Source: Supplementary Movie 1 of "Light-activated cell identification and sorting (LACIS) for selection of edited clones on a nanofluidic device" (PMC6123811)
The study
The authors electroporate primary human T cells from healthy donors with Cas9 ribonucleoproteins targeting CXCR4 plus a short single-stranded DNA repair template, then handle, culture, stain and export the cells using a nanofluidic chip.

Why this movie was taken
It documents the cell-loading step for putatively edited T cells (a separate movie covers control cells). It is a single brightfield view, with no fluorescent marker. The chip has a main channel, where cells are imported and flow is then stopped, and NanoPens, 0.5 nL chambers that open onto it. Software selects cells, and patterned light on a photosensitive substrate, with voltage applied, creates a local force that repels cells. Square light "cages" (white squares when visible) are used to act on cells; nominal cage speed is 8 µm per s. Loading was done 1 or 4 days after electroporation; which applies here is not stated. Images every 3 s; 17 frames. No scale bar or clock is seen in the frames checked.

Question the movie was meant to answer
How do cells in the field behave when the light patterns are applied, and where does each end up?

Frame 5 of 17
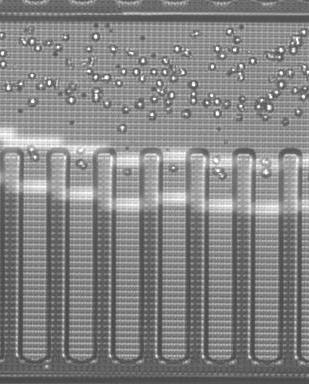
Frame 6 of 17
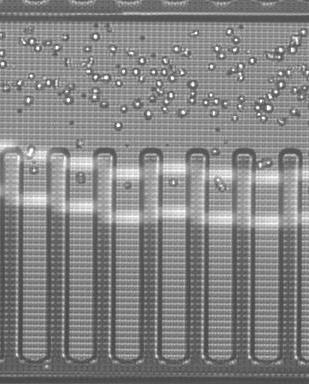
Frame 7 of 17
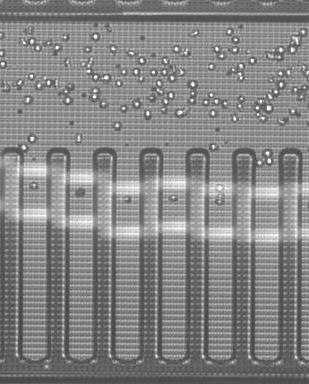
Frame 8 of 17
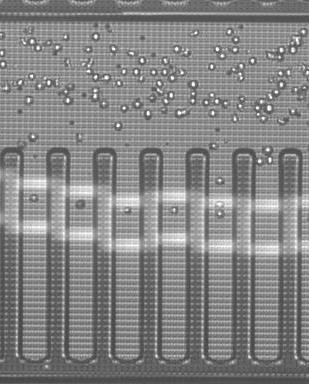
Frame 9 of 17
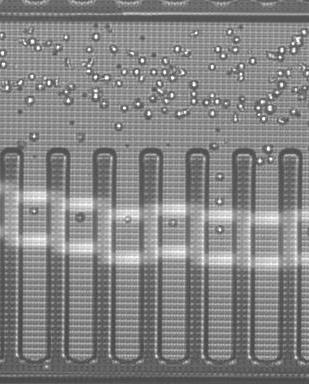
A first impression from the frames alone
A touching pair becomes one broad dim disc while caged, then shows two lobes after release: possibly stood on end by the field. Seen: two touching bodies enter (frame 5), look elongated (6), then form a single broad, dim, round outline (7-13) with no member visibly lost. After the cage goes off, an off-centre bright spot beside a dark lobe appears (14-15), then two side-by-side lobes (16-17). Established: particles in contact in an AC field tend to chain along the field lines. Inference: if the field here is mainly vertical, the pair may be turned upright, hiding one cell above the other, and topple over seconds once the field is gone. A doublet would then look like a single cell exactly during transport and become countable only after release, which matters for a clonal workflow. One irregular or enlarged cell, or defocus, remains possible.

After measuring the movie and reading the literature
Caged T-cell pair looked like one cell
In one chamber, a T-cell body looked like a single dim disc while a light cage carried it and stretched into two lobes over about nine seconds after release; the paper's later picture of that chamber shows two touching cells, but whether the electric field stood a pair on end was not tested.

T cells meant to found single-cell clones were pushed by light cages into pens. In one pen, the second, the cage carried something unlike its neighbours. Three bodies are in that cage in frame 3; one ends up outside at the pen mouth, and an uneven two-part body goes in. From frame 7 to 13 it is a round, dim disc with no bright core. After the cage is off it lengthens in order. Its aspect ratio runs 1.48 on entry, 1.00-1.20 in the cage across two measurements, then 1.04, 1.15, 1.37 and 1.47 in frames 14-17. The other caged cells kept bright cores; drift and empty-pen noise are small. So the change is real, in 1 of 4 caged bodies measured here and 0 of 16 in Movie 2.

The tests that would explain it are missing: there is no nuclear stain and no focal stack. Two cells is the likelier reading, chiefly because the paper's own Fig. 2a, made from this loading, shows the dim disc in its second panel and two touching cells in that pen in its third. That panel is later and the pair sits higher, so identity is inferred. The paper does not mention it. Size does not help: the disc covers 94-116 px against 51-67 px for released neighbours, but single-looking cells in Movie 2 reach 136 px.

Upright posture is less certain. Settling over 9-12 s fits a tilted pair, and bead chains are known to turn upright above electrodes (PMC6187656). But the disc is no smaller than the flat outline, and the lobes in frame 17 are only 2.8 px apart. Four other caged pairs did not do this: two in Movie 2 stayed flat, a third switched views before release, and one in pen 5 lay in plane. Single cells also show high aspect ratios in isolated frames, and a dim disc appears in Movie 2 without a cage. Theory says like particles lying flat repel rather than stack (PMC6190311). Tilt from dragging, or one irregular cell changing shape, stays open; the field as cause is untested.

For clonality the lesson is modest. The authors count cells at the end of loading and say they used pens that began with single cells, so this pen may have been excluded. Still, the legend calls the captured cells singles, and this pen holds a colony at 72 h. What is left as new is one example. A focal stack during transport, with a nuclear dye, would decide it.

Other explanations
1. One large or irregular T cell that rounded, rolled or was refocused and then changed shape (about 35%). For: near-constant footprint within the range of single-looking Movie 2 bodies; lobes only 2.8 px apart; outlines also change after release in Movie 2 pens 13 and 16. Against: three bodies in, one left; two cells in that pen in Fig. 2a, unless one arrived later or the cell divided. 
2. A flat pair at another height, its two cores defocused (about 10%). For: footprint does not shrink; Movie 2 pen 7 becomes a dim disc after release, so dimness does not require field or upright posture. Against: the outline should stay near 1.5, but is 1.0-1.2 for seven frames; caged neighbours stay bright. 
3. Tilt from dragging or rolling against the trailing wall or floor, not from dipole alignment (a cause within the best reading, not separable from it here). For: Movie 2 pen 15 switches between one-core and two-core views while still caged; pairs in pens 7 and 8 stayed side by side for about 5 and 7 frames with the cage on; the pen 5 pair in the main movie lay in plane (aspect ratio 1.89, frame 7). 
4. Display or light artefact (under 5%): drift, empty pen and neighbours argue against it.

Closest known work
Nearest opened: PMC6187656 (passages). Bead chains lie flat between electrodes, stand vertical above them, and tumble as flow carries them. Same: touching particles turned between flat and upright by a nonuniform AC field during transport. Differs: beads, interdigitated electrodes, flow, no release. Left as new: only the one example with T cells in a light cage, and its possible effect on counting. 
PMC6190311 (opened): simulation; like particles in a plane perpendicular to the field repel and cannot leave the plane. Speaks against flat cells stacking by themselves. 
PMC6001685 (opened): theory of field orientation of ellipsoidal single cells; reorientation only above 10 MHz in its model. 
Not opened, seen as search results: PMC9394343, PMC10972513, PMC3649436, PMC5013433. No hit announced pairs hidden during light-cage loading; openly licensed papers only.

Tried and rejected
A general field effect on bodies in the dark channel, by frame-to-frame change: values wander (6.8-14.1) with no clean switch-off step, so nothing is concluded. The body at the pen mouth flickers in frames 6-14 and is bright and elongated in 15-17; one object outside any cage, not used. Footprint as a test of cell number: rejected, because single-looking Movie 2 bodies reach 136 px. Movie 2 aspect ratios before release are spoiled by light bars in several pens (areas above 200 px), so image strips were used there; the 0 of 16 rests on those strips and post-release values.

